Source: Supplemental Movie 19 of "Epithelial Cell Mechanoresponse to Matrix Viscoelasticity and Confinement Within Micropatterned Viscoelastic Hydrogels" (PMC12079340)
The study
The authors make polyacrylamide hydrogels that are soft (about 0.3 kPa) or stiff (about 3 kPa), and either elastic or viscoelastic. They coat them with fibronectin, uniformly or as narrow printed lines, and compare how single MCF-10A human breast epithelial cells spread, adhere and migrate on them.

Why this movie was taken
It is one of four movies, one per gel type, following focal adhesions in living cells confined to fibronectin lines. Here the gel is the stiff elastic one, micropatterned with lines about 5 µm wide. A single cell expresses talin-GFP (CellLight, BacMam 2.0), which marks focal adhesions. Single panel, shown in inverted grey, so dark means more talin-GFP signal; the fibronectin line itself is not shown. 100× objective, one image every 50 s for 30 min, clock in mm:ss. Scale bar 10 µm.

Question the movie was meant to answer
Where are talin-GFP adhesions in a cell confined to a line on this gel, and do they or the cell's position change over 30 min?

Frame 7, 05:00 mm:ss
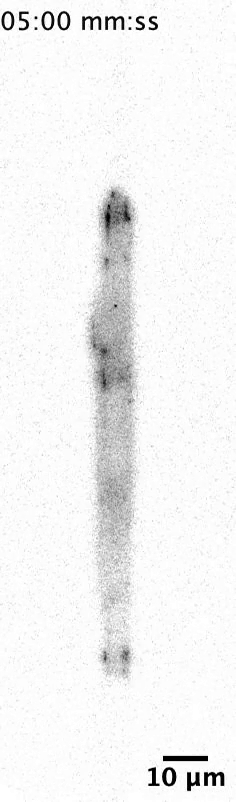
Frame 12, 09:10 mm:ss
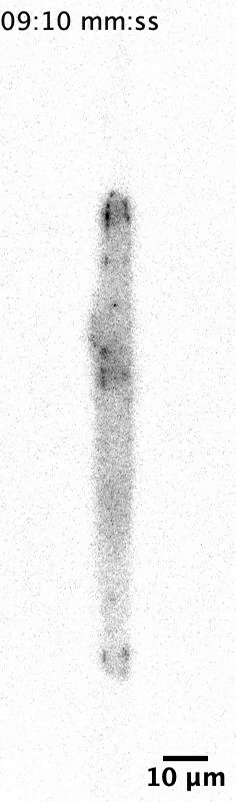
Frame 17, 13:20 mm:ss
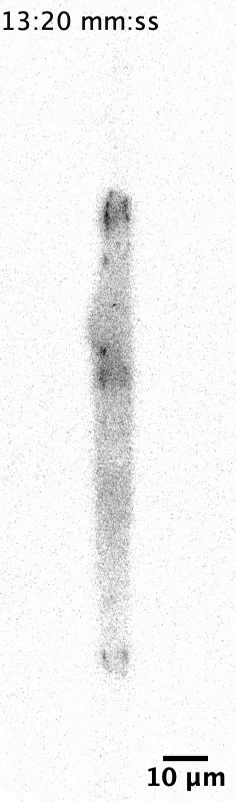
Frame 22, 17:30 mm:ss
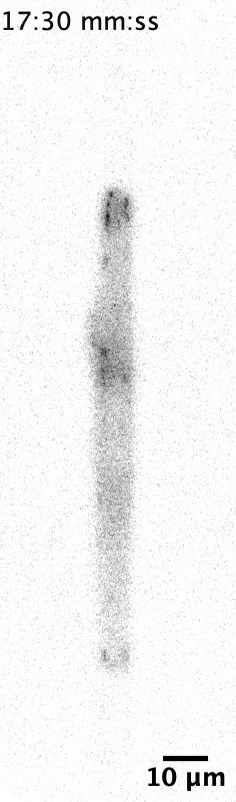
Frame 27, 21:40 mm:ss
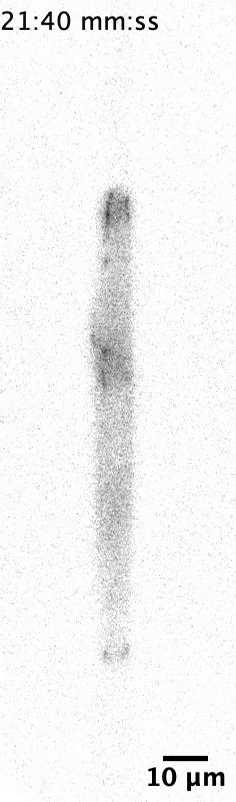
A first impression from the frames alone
Talin thins at the future retracting end several minutes before the edge withdraws and the sites slip. Seen: the two weak-end sites lose contrast against nearby cytosol between about 05:00 and 13:20. The edge beyond them starts to draw in only at about 12:30, and the sites slip from about 19:10. The edge retracts about 6 µm in total. Known: talin links integrins to actin, and weakened adhesions can slide under contraction. Inference: local talin loss lowers anchorage and marks the future rear before shape or position does. This is one cell without a force readout, and bleaching of slowly exchanging talin could mimic the early loss.

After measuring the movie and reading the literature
Adhesions fade before the cell end retracts
In one of two breast cells on stiff sticky lines, the adhesion protein talin faded at one end about 7 minutes before that end clearly pulled in; the paper already describes this one-sided loss, and in the second cell an adhesion at the advancing end faded just as early.

The claim that talin loss marks the future rear fails the one comparison available, and whether it weakens anchorage cannot be tested: there is no force, actin or second adhesion marker. What remains is a timed sequence in one cell (S19).

This cell lies along a fibronectin line, with strong talin-GFP adhesions at its upper end and two small sites at its lower end. With nearby cytosol subtracted, both lower sites keep about 90% of their signal in frames 5-8 and drop to about 55% by frames 13-15. They cross 80% at 5.8 and 6.7 min, or 6.7 and 7.5 min after bleach correction. The edge beyond them stays put until 13.5 min (12.5-14.5), then withdraws 6.1 µm. The sites hold until about 21 min, then slip inward, the right further than the left.

Bleaching is the main rival. Total cell signal falls to 0.87 by frames 13-15. The lower sites lose 0.062-0.069 per min; every other measured site loses 0.039 or less. The contrast difference survives assumed display floors, and the lateral edge shows no early blur, though it widens from about frame 19. Three measurements go against a clean separation. A faint upper site that never retracts falls to 0.34 by frames 15-18, lower than both weak sites then. The top-right site crosses 80% at 9.2 min. The left weak site's bleach-corrected 60% crossing, 14.2 min (8.3-19.2), is not clearly before the edge.

In S20 (stiff viscoelastic line) the lower end also loses talin and retracts about 5.3 µm. Yet an adhesion at its advancing upper end falls to 0.54 by frames 13-15, against 0.59 and 0.69 below. In fixed regions it crosses 60% at 6.7 min, earlier than the lower-right site at 9.2 min. The lower edge is steadily falling by 9.2 min, whereas the lower-left adhesion crosses 80% only at 10.0 min. So one-end fading with retraction occurs in 2 of 2 stiff-line cells, a clear lead in 1 of 2. Neither soft-line cell (0 of 2; S17, S18) shows sustained end retraction.

The paper already describes the event: cells on stiff lines show "dynamic FA disassembly on one side, enabling migration in the opposite direction", citing this movie and S20, explained by a motor-clutch model. Figure 4 shows fixed adhesions and a schematic; I found no talin time course in Figures 3 and 4 or the supplement text. Adhesion sliding with disassembly is known elsewhere.

Verdict: a real, measured example of an event the paper already reports. Only its timing, in one cell, is additional.

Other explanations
1. Bleaching of slowly exchanging talin. FOR: all sites fade; top-right reached 0.73 and the faint site at (258,124) 0.62 in frames 13-15, the latter 0.34 by frames 15-18. AGAINST: under the same illumination five other sites were at 0.81-0.95 in frames 13-15. It contributes; sufficient alone only if exchange differs between sites. FRAP would test it and cannot be run. About 12%.
2. Focal drift or tilt lifting the weak end. FOR: lateral edge width at the weak end rises from about frame 19 (4.6-6.0 px against 3.1-4.3 px before). AGAINST: no steady rise while contrast falls in frames 1-18. A local lift cannot be excluded without z-stacks. About 8%.
3. Display clipping or gamma. FOR: 8-bit movie, black level unknown. AGAINST: the ratio difference persists with floors of 10 and 20; gamma was not tested. About 3%.
4. Edge withdrawal comes first and adhesions fade because of it. AGAINST in S19: the edge is stationary to 11.7 min while excess falls about 45%. Not excluded in S20, where the edge was falling by 9.2 min and the lower-left adhesion crossed 80% only at 10.0 min.
5. Rising contraction first, talin loss as its consequence. Untestable here; compatible with the best explanation.

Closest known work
Nearest opened: PMC12079340 (source): same event, same movie, same explanation. What is left as new is only the timing in one cell.
PMC11217342 (opened, passages): forced microtubule/talin linkage gives a local myosin and traction rise, then adhesion sliding and rapid disassembly. Same: inward sliding and disassembly. Differs: optogenetic, vinculin marker, disassembly during sliding, whereas here most talin loss precedes sliding.
PMC6686007 (opened, passages): paxillin adhesions at retracting edges are less dynamic than at protruding edges; no retraction lead in the passages read. Fits S20, where the advancing end also loses adhesion signal.
PMC11062138 (opened, passages): review of 1D migration including stick-slip and traction asymmetry.
The stick-slip paper cited by the source (ref 41) and papers on adhesion dispersal and slip could not be opened (ids tried from memory), so they were not compared.

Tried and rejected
Peak-in-box tracking is affected by saturation and noise; replaced with local-cytosol-subtracted regions. Automatic peak finding picked up clock and scale-bar text; ignored. Gain-2 views of S20 were blank; replotted in a check. Rejected as sole cause in S19: whole-cell bleaching, saturation, black-level floor, early defocus. Rejected as a general claim: talin fading predicts the retracting end (fails in S20).

